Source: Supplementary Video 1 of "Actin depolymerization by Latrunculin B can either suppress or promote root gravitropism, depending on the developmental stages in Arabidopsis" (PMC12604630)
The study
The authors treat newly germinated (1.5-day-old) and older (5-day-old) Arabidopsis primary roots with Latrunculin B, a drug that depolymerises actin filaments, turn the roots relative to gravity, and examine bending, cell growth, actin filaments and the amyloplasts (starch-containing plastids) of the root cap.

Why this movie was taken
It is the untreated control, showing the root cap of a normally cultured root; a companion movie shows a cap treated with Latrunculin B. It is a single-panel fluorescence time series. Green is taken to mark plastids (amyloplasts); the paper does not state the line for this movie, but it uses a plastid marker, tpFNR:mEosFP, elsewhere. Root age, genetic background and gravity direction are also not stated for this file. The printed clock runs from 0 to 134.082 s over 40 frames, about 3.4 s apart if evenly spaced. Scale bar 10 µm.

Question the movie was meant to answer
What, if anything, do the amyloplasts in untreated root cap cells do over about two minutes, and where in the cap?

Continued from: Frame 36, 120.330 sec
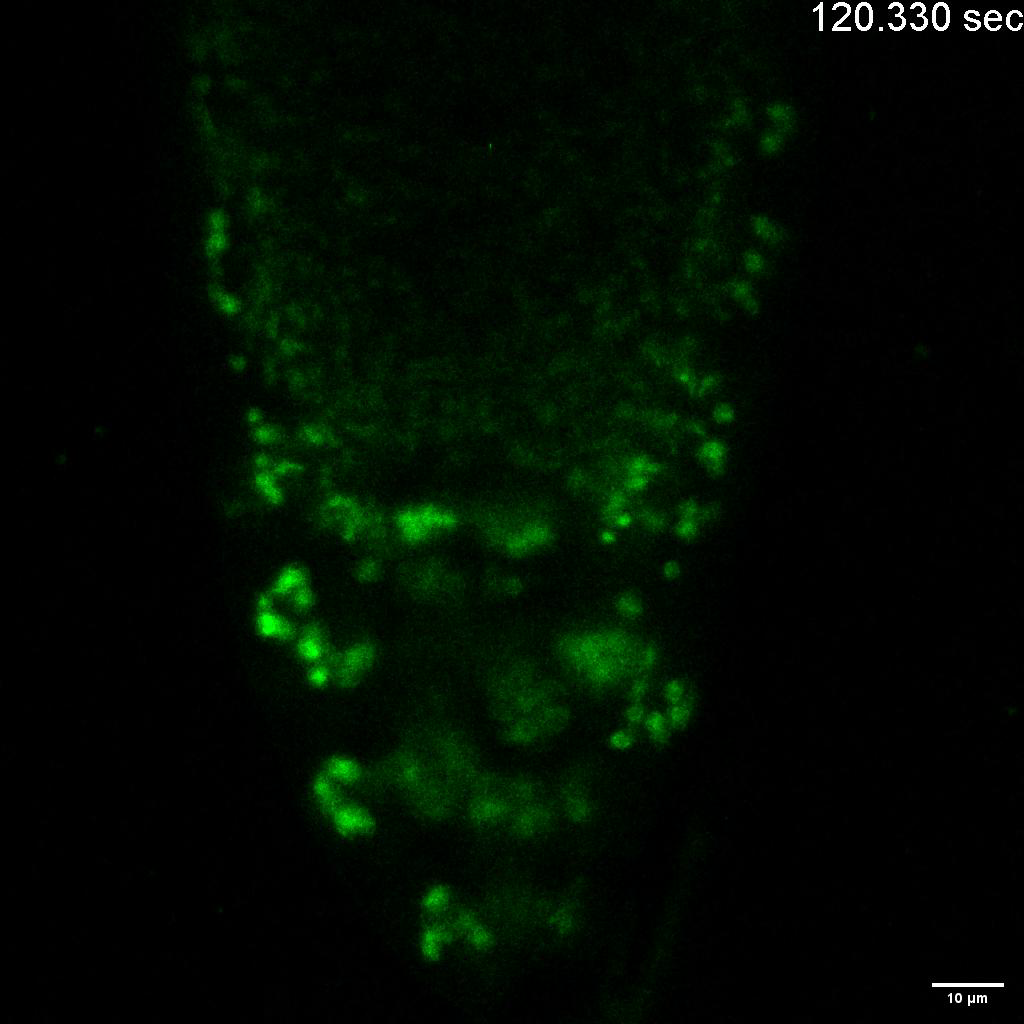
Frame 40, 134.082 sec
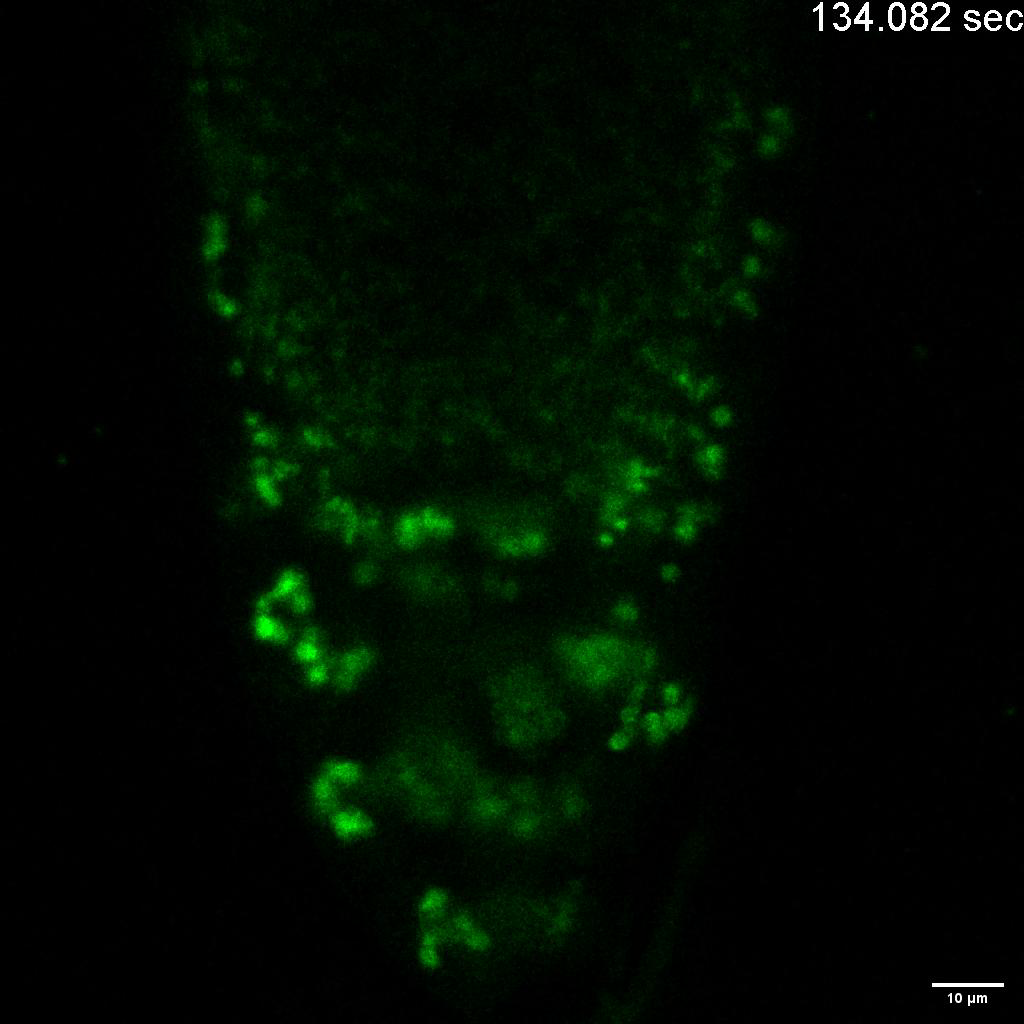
The amyloplasts are still being jostled as the recording ends, with no sign of settling into a final arrangement. In the upper central cell, the compact oblique bar breaks up within about 3 s, then regroups by 134 s into a shallow arch: a bright clump at one end and a line of bodies raised toward the meristem. Its neighbour's crescent resolves into separate plastids, still along the tipward edge. In one flank, the file beside the hazy cluster draws into a straighter line at about 127–131 s and has partly relaxed by 134 s, possibly shifting along a cytoplasmic strand or cell edge, while the bright curved chains opposite barely change. At the very tip, one plastid pulls slightly tipward of its partner.

Over two minutes, then, these plastids shuffle locally, usually by about a micrometre and at most by two to three at the very tip, most clearly there and in the upper tier. The regrouping is partly reversible, but the two upper central groups end displaced in opposite directions by about 0.8–1 µm: one toward the meristem, the other toward the tip. The whole root advances about 4.2 µm in total. Actomyosin working against weight fits this, but only comparison with the Latrunculin B-treated cap can test actin's part.

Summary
Amyloplasts in the cap of this untreated root shuffle within their cells without crossing them. In other work, starch-heavy columella amyloplasts act as statoliths: they settle and signal the direction of gravity, while actomyosin is thought to jostle them (PMC7601833, PMC8039511). Here, in the upper tier, one central cell's two-lobed cluster flattens by 34 s, splits into two clumps at 38–41 s, and has one end raised about 2 µm above the rest by 51 s. It regroups into two lobes by 86 s, a core with an arm by 103 s and a shallow arch by 134 s. Its neighbour's plastids stay near the tipward edge, gathering at 96–103 s and spreading again by 110 s. Beneath this regrouping, the first group drifts about 1 µm toward the meristem and the second about 0.8 µm toward the tip. At the very tip, one plastid draws 1.7 µm toward its neighbours by 34 s, and a row turns between about 52 and 86 s, then largely keeps its new arrangement. Most flank chains hold their curves. The whole root meanwhile advances about 4.2 µm tipward and shifts 2–3 µm sideways, carrying every group along. No arrangement looks final, which fits agitation working against weight if the tip points down.

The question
The movie answers this partly. Amyloplasts rearrange by about a micrometre relative to their neighbours, occasionally two to three. The groupings are partly reversible, but the opposite shifts of the upper central groups are not reversed. The upper-tier central cells show this best (34, 51, 69, 103 and 134 s), with the very-tip cells equally active (34, 69 and 86 s). Flank chains change less; a file beside one hazy cluster straightens only briefly, at 127–131 s. No sustained streaming or cell-wide movement is visible. The single plane cannot fully separate movement from focus change: total signal falls by about 43%, yet one edge cluster gains nearly half again in its share while the cluster beside it loses a sixth, so the focus probably drifts there. Gravity's direction is unstated, so settling cannot be tested. In the Latrunculin B companion, the clearly imaged cap groups change pattern several-fold less over 17 s, although that root advances almost as far (3.7 µm). That fits an actin-dependent agitation, but it is one root each, with different brightness and cell arrangement.

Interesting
First, the two upper central cells change out of step (51 and 103 s) and their groups end displaced in opposite directions, suggesting that each cell's own forces drive its plastids. I am moderately confident, since depth overlap could mimic this. Fast three-dimensional tracking with an actin marker, with and without Latrunculin B or myosin inhibition, would test it.

Second, some flank plastids keep a curved arrangement around unlabelled space throughout, while central groups rearrange. A nucleus or vacuole, or tethering to it, may hold them. I am confident that the curves persist but unsure of the cause. Nuclear and tonoplast markers, plus rotating the root, would show whether the plastids follow the organelle or gravity.

Third, the root advances at about 2 µm/min with no measurable stretching among cap landmarks, and it turns by about 0.4° as a rigid piece, which is why the tip shifts sideways slightly more than the tissue behind. Elongation or bending behind the field could push and swing the cap. I am confident of the displacement but not of growth or bending, because slippage could contribute and specks outside also drift by 1–2 µm. Wider-field tracking of cell walls against fixed beads would distinguish them.

